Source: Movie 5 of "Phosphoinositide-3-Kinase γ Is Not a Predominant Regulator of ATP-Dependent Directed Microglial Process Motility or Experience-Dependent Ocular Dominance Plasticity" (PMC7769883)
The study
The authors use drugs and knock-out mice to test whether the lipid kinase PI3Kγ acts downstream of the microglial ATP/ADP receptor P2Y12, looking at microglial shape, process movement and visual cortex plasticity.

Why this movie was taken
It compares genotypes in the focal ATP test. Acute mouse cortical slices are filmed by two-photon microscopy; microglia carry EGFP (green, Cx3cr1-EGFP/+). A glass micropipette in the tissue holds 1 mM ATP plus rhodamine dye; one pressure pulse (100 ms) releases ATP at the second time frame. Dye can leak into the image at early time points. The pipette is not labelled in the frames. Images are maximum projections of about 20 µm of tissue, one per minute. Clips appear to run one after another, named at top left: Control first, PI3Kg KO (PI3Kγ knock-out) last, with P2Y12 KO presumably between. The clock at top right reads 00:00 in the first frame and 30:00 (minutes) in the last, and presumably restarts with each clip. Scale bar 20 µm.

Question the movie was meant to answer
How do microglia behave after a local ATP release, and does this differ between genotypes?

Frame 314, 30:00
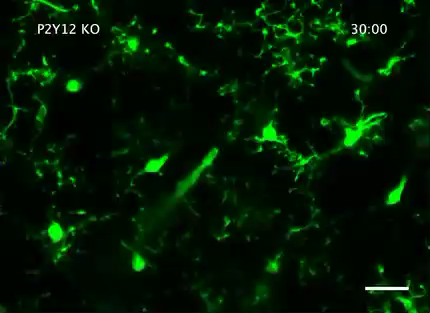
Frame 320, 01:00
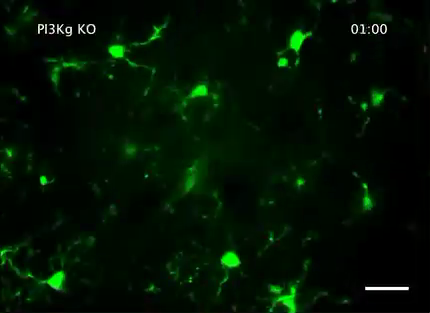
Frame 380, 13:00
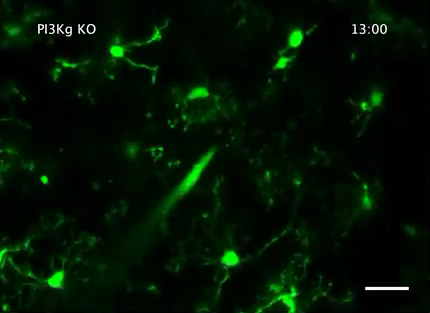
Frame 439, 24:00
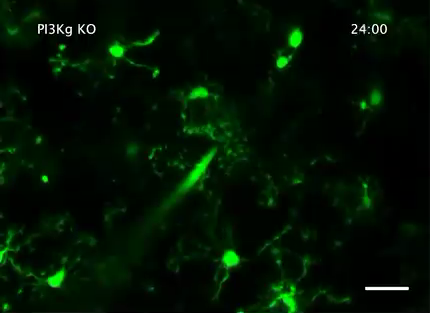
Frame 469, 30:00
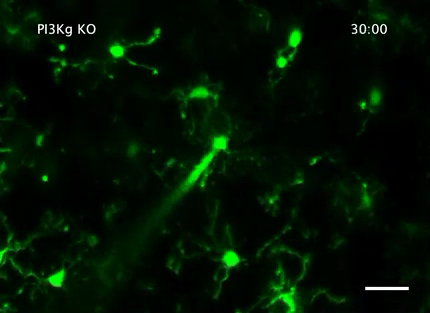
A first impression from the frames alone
The PI3Kγ knock-out delay may lie mostly in starting recruitment, not in advancing once started. Seen: control endings swell by 04:00 and merge by 18:00, about 14 min from onset to closure. In the knock-out, a few endings appear from about 09:00, steady recruitment starts near 14:00, and tips pack at 28:00-30:00, again about 15 min from steady onset. Final masses are similar in size. Inference: losing PI3Kγ may lengthen the lag or raise the response threshold, while the later ingrowth machinery stays near normal. The notes treat the delay as one quantity. Counting from 09:00 gives about 20 min, so the result depends on how onset is defined, and there is only one slice per genotype.

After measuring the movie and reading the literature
Knock-out microglia respond early but gather late
In the one filmed slice lacking PI3Kγ, microglial tips already move toward the ATP source in the first minutes, as in controls, but gather at it near 29 minutes instead of 18, so the delay seems to build up mainly on the way rather than before the start.

The first reader proposed that microglia lacking PI3Kγ start late but advance normally once started. Two limits come first. There is one knock-out slice, and the test that would separate a fixed lag from slow transit is only suggestive in it: the gap grows inward by more than 2 min in 75-94% of resamples against five controls, never 95%. Single-tip tracking and ATP-dose tests could not be run.

The late closure is real: about 17-18 min in the control clip and 28-30 min in the knock-out. A long silent lag is not there. Between 2 and 6 min, processes 20-38 µm from the tip already move inward at 0.32 µm/min in 8 of 10 sectors, within the 0.32-0.70 of five control clips. The same measure reads near zero in the P2Y12 knock-out and with the P2Y12 blocker. Against its matched control the knock-out front is 2.7 min late at 24-33 µm and 11.5 min late at 6-15 µm, so the best estimate is that most of the delay builds up in transit.

The impression of a lag has a simple source. Very near the tip a slow front arrives late and fills quickly, so the 3-12 µm curve looks shifted (10% at 14 vs 7 min). Onset was also judged by different signs in the two clips.

Several measurements do not favour slow transit. A straight-line fit gives nearly equal speeds for the matched pair. Flow near the tip is as low with forskolin, and nearly so in the Movie 3 control, although both close earlier. The last six minutes of knock-out ingrowth are fairly quick. A 2-3 min onset shift remains. Control closure spans about 10-22 min over five clips, so the exact 29 min should not be trusted. One inhibitor clip (IPI-549) also shows early inward motion and late closure, at 22-23 min.

The paper's replicates decide the matter. With five knock-out and four control animals, Fig 4L shows directional velocity near half of control from about 3 min, without a silent period, and Fig 4N shows convergence leaving baseline with control but climbing less steeply. The text reports reduced velocity and spared maximum convergence. Fig 2 finds morphology unchanged, which argues against the short-process explanation given for the P2Y13 knock-out (PMC6916289).

Seen: early inward motion, late arrival. Untested: whether tips are slower or fewer take part, and why. A later start far from injury in vivo (Fig 6J) is the only open lead.

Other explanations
1. Long lag or raised threshold, then normal advance (first reader). For: 3-12 µm curve looks shifted by 7-9 min; last 6 min fairly quick (0.57); bootstrap does not exclude a uniform shift at 95%; outer-gap upper bound 9.8 min. Against: flow at 2-6 min in 8 of 10 sectors; Fig 4L-N. Probability 0.08.
2. Slice geometry: sparser or more distant processes in this KO slice, as shorter processes delay P2Y13 KO cells at normal speed (PMC6916289). For: sparse field; controls vary about 10-22 min. Against: Fig 2B-G shows no density, spacing or Sholl difference; Fig 4M velocity p = 0.0089. Likely contributes to the exact 29 min; as main cause 0.13.
3. ATP dose, tip depth, dye or pipette drift. For: strong dye haze at 0-1 min in the KO clip; tangential flow; dose unmeasured. Main cause 0.04.
4. Display or bleach-correction artefact: timing is also seen by shape and motion. Negligible.

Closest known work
PMC7769883 (source, opened): same experiment with replicates; plots reduced velocity from the first minutes and slower convergence. What is left as new: only an explicit onset-versus-transit split in single clips, which agrees with its plots.
PMC6916289 (opened, passages): P2Y13 KO processes take 46% longer to converge on an ADP pipette at unchanged speed, because they must grow further. Same: late convergence separated from speed. Differs: gene, and distance is the explanation.
PMC2518103 and PMC4739120 (abstract openings only, not opened): PI3K in neutrophil polarity and leading edge; context.

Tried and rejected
Raw-intensity kymograph: tip mass swamps the early front and makes the KO look silent until about 14 min. Optical-flow runs in checks: no output or runaway values; redone with clipping and sector bootstrap. Straight-line front fit: ambiguous with two tracks, and it does not separate the matched pair. Near-tip flow as a speed measure: dropped as a sole argument because Movie 3 control and forskolin also read low. Long lag then normal advance: rejected as main cause.

